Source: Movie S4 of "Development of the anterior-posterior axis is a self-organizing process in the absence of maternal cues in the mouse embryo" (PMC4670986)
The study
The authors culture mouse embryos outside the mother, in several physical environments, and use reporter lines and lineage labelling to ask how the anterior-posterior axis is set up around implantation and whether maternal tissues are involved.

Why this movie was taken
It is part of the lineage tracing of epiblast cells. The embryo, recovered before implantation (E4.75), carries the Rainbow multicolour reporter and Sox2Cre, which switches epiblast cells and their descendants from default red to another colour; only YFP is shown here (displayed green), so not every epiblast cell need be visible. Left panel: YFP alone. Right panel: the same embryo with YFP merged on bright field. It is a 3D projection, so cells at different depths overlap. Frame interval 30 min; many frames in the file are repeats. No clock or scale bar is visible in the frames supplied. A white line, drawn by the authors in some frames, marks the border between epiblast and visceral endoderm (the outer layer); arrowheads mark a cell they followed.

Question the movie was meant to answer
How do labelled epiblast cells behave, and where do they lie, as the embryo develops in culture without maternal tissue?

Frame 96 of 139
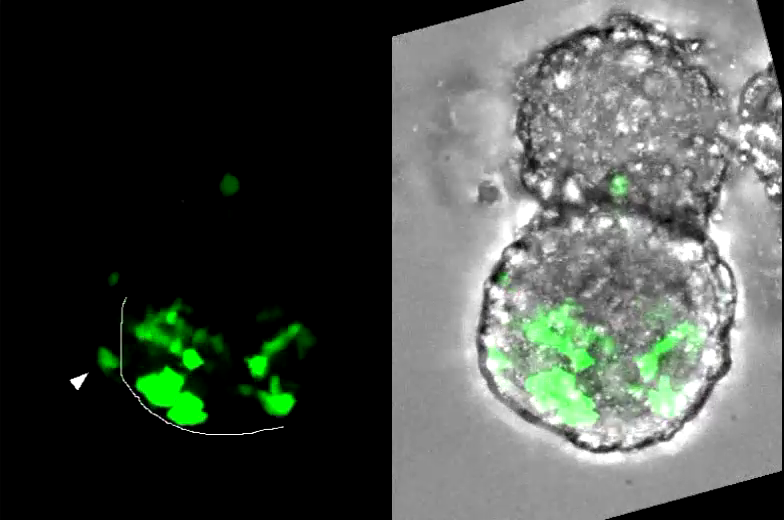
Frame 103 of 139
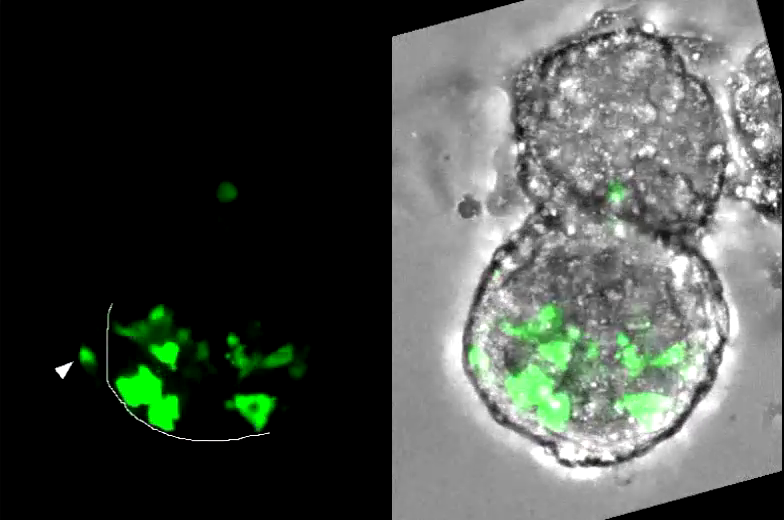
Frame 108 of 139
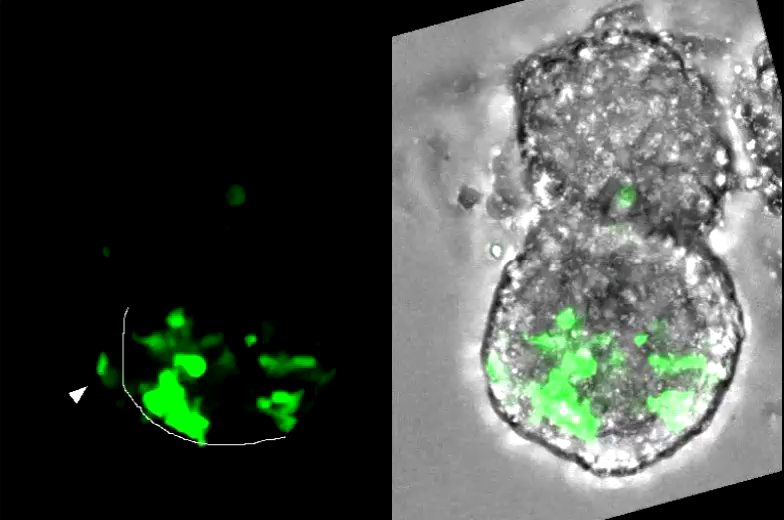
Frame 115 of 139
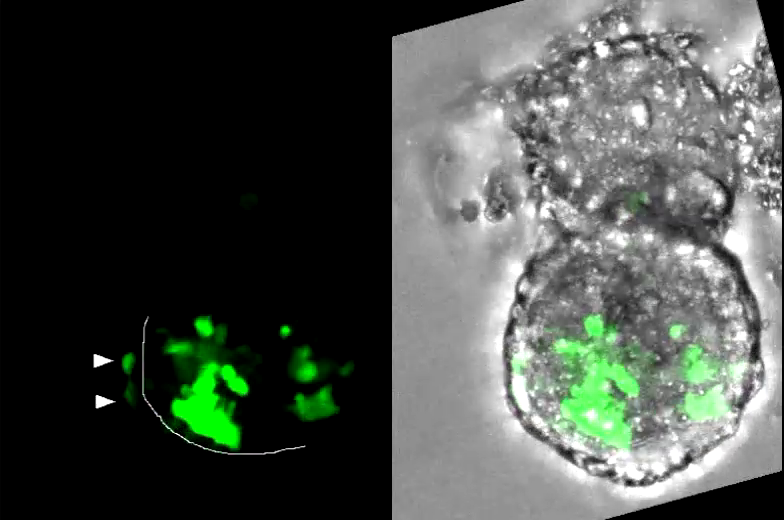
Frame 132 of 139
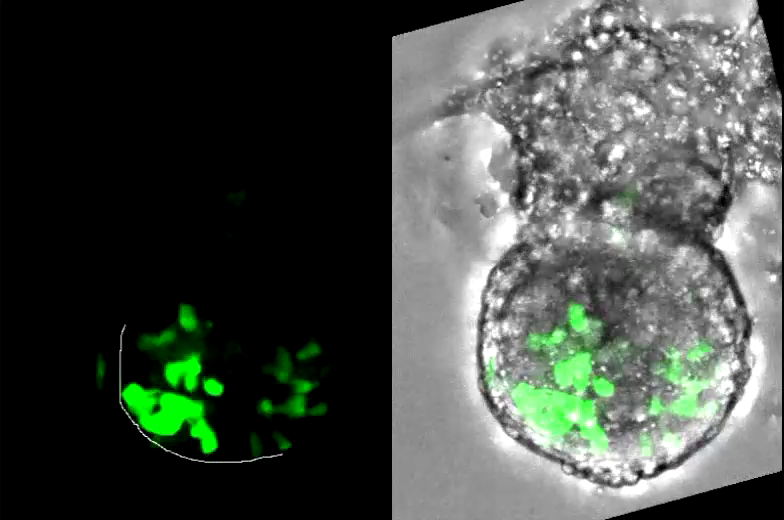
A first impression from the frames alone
The crossed cell keeps its proximodistal level, away from the tip, rather than moving as DVE would. Seen: after 91 the labelled body stays on the flank, a little more than halfway from the constriction to the distal tip, for the remaining roughly 6 h, with no clear proximal shift. Known: DVE arises at the distal tip and later moves proximally. Inference: this crossing was not at the expected DVE site and the cell does not show DVE-like movement, so entry into the outer layer and axis formation may be separable. The embryo may be too young for DVE migration, and there is no DVE marker.

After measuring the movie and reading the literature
Epiblast cell joins outer layer, stays on flank
In one cultured mouse embryo, an inner (epiblast) cell moved into the side of the outer layer, appeared to divide and stayed at roughly the same level for some 6 hours while its label faded, which fits the authors' own report that such crossings occur at scattered places and are not needed to set up the body axis.

Around implantation the mouse epiblast is wrapped by visceral endoderm. A patch at its tip, the DVE, later moves up one side and marks the anterior. An earlier study proposed that epiblast cells crossing into the outer layer create the DVE. The first reader saw that the crossed cell here sits on the flank and does not climb, and inferred that crossing and axis formation may be separable.

Two limits come first. This movie has no DVE marker, so the cell's identity cannot be tested. And staying still is weak evidence: in Movie S3 a real Cer1 patch shows no net climb over 4 h (eye-placed axes).

The observation holds for 1 lineage in 1 embryo. Over 12 steps, nominally 6 h, the lineage averages 71-79 degrees from distal, with a slope of 0.09 deg/h and an error range that includes zero. Correcting for tilt in five frames gives a rise of 8.7 degrees, range -5 to 22, so a slow climb is not excluded. The method can see movement: a second YFP body on the same flank shifts proximally from 103 to about 120 degrees over f79-99, and the Cer1 domain in Movie S2 moves from tip to side within roughly 7-8 h.

It is not one cell throughout. It splits in two by frame 115, and about 85% of its signal is gone by the end, when one faint body remains. The second YFP body reaches the surface, and a labelled body lies outside the embryo at frame 108. Loss of such cells is therefore a serious rival to stable integration. The white border line keeps nearly constant height and appears to be a moved template, so crossing should not be judged from it alone.

The source paper already states the inference. Crossed cells embed at different positions or are excluded, none contributed to the DVE, and crossing is not required for DVE formation. Fig. 1K plots positions, lateral commonest, and Fig. 1L shows this embryo. A later study found no Oct3/4- or Sox2-marked cells in the DVE region (PMC5686177). Matching Fig. 1L by eye suggests the movie omits time points, so 6 h is probably a minimum.

I commit to an ordinary lateral, non-DVE crossed lineage (about 65%), with loss of the lineage as the main alternative (about 20%). What causes the crossing and the fading is untested. As a discovery this scores low. The decisive test is an epiblast lineage label and a Cer1 reporter in the same embryos, imaged longer in 3D.

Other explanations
1. The lineage is being lost (shed, dying), so its fixed level says little (about 20%). For: about 85% fading and one body left; a second labelled body on the same flank reached the outline at f96-99, and at f108 a refractile YFP-positive body lies outside the embryo, then is gone from f111 (that these are one body is inferred, as f103 shows only a trace). The paper says some crossed cells were excluded. Against: the arrowed lineage is still inside the outline and flattened at f132-139. Flattening or depth change could dim it.
2. DVE cell not yet migrating, or displaced laterally (about 8%). For: no marker; S3 patch stationary. Against: off-tip entry; the authors report no DVE contribution.
3. Slow proximal drift below resolution (about 25%, not exclusive): +8.7 deg, range -5 to 22.
4. Embryo rotation or projection hides movement (about 10%, not exclusive). Tilt changes by only about 6 deg, but depth cannot be measured here.

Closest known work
Nearest: PMC4670986 (source, opened): same embryo, same flank position, same conclusion. Left as new: only a position-versus-time measure in 1 lineage.
PMC5686177 (opened by keyword): no Oct3/4-lineage (0 of 7), Oct3/4+ (0 of 14) or Sox2+ cells (0 of 4 at E5.5, 0 of 5 at E6.0) in the DVE region; says all DVE comes from Lefty1+ progenitors. Same separation of epiblast from DVE; differs in following no lateral crossed cell in the passages read.
PMC4216468 (review, opened by keyword): AVE forms at the tip and moves proximally; no lateral epiblast crossing in the passages read.
PMC6553843 (opened by keyword): embryonic VE division accompanies AVE migration; no epiblast-derived VE cell in the passages read.
Hiramatsu et al. 2013 (Dev Cell) was not opened; known only through these papers as the opposing claim.

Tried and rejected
The first angle mask mixed in epiblast from f127 on and gave a false distal shift (47-52 deg); replaced by isolated components. Automatic segmentation of the S2 embryo failed on the feeder background; discarded for eye-placed axes. Bleaching as the cause of fading: epiblast does not dim in parallel, but saturation weakens this test. Six literature searches returned no other paper, by title and opening, that films a lateral crossed cell over time.

